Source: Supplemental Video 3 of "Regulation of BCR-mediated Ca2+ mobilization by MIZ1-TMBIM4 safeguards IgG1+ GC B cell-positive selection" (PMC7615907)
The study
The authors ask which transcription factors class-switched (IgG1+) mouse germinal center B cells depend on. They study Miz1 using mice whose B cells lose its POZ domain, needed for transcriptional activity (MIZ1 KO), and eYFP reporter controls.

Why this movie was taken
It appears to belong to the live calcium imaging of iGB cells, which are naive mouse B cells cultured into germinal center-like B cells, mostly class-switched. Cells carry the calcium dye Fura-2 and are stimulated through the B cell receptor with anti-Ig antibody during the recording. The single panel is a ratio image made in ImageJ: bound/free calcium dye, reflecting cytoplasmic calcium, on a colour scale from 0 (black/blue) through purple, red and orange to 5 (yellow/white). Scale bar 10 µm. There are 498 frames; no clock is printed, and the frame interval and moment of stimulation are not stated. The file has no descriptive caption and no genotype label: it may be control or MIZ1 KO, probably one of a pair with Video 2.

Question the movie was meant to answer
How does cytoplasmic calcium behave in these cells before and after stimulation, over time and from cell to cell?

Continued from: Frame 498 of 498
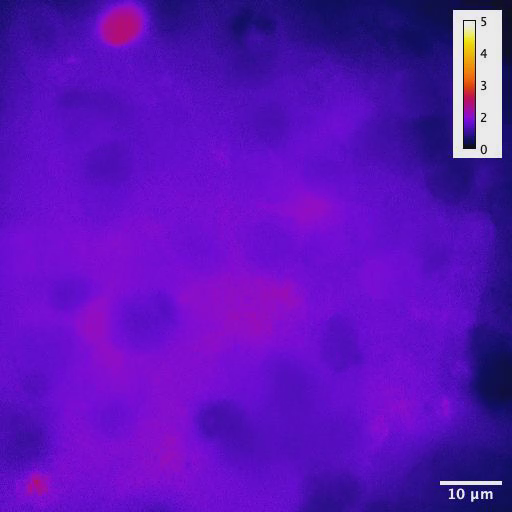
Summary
Resting B cells keep cytoplasmic calcium low by pumping it out and into the ER. From other work, B cell receptor crosslinking drives PLCγ2 to make IP3, which releases ER calcium; store emptying then opens Orai channels. In this movie, up to about frame 75, scattered cells pulse out of step to about 2–2.3. All cells are jolted for one frame at 69, probably as anti-Ig is added. A diffuse rise at frames 75–79 is followed by a surge through the cluster. Cells switch on individually from frame 80, several jumping to 3 or more at frames 83–86, while late cells join until about 104. The strongest reach about 3.5–3.7. Some recover by frame 92, most decline between 92 and 150, and the slowest strong responder fades by about 252–261. The population then stays near its starting range to frame 498, with occasional small pulses. Pumps have therefore restored low calcium in most cells. At least one cell never visibly responded.

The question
Before the surge, most cells are low at any one moment, with brief, unsynchronised pulses (frames 1–75). Calcium then rises sharply in many cells; the field's typical level climbs from about 1.5 to 2.5 by frame 92, falls halfway back by about 144 and is within a tenth of the rise by about 263. Onset, height and duration vary: neighbours start up to about 24 frames apart and differ severalfold in recovery time. The decline fits other work in which the anti-IgM response of mouse B cells lasted over three minutes and then fell, attributed to receptor internalization or ion pumps (PMC8060033). The paper's other calcium recording, also unlabelled, shows the same jolt at frame 69, then a slower and smaller rise (10–90% at frames 83–104 against 79–89 here; peak about 2.1). The movie answers the question partly. The time course and variability are clear, but the stimulation time is inferred, the frame interval is unknown, the scale labels are rounded, and out-of-focus haze blurs individual levels. With neither genotype known, the difference between the recordings says nothing about Miz1.

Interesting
1. One upper-left edge cell fires in short series, each pulse after the first usually smaller: near frames 14 and 27, before the surge, then 174, 185 and weakly 193, then 278, 291 and 304, then 415 and 426. Spacing within a series is ten to thirteen frames, with long silences between. Because the pattern precedes stimulation, tonic signalling with partial ER refilling is more likely than residual anti-Ig signalling. Confidence is good for the pulses and moderate for the cause, since identity across the gaps is assumed. Blocking Syk, PLCγ or SERCA while tracking such cells would test this.

2. Some cells jump within one frame (upper right and lower left, frame 83), whereas the left-edge cell climbs over three (84–87). This could reflect different IP3 production or receptor density. Confidence is moderate, because haze affects ratios. Measuring surface receptor on the same cells, or uncaging IP3, would separate these causes.

3. Of two touching low cells below the centre, the upper one jumps at frames 89–91 and clears, while the lower stays silent beside it. A round cell just above the centre also barely changes. Poor antibody access alone is therefore an unlikely cause. The silent cells could lack receptor, differ in class or differentiation, or be dying. Confidence is high that the pair differ, low about why. Ionomycin at the end, viability dye and IgM/IgG1 staining would distinguish these possibilities.

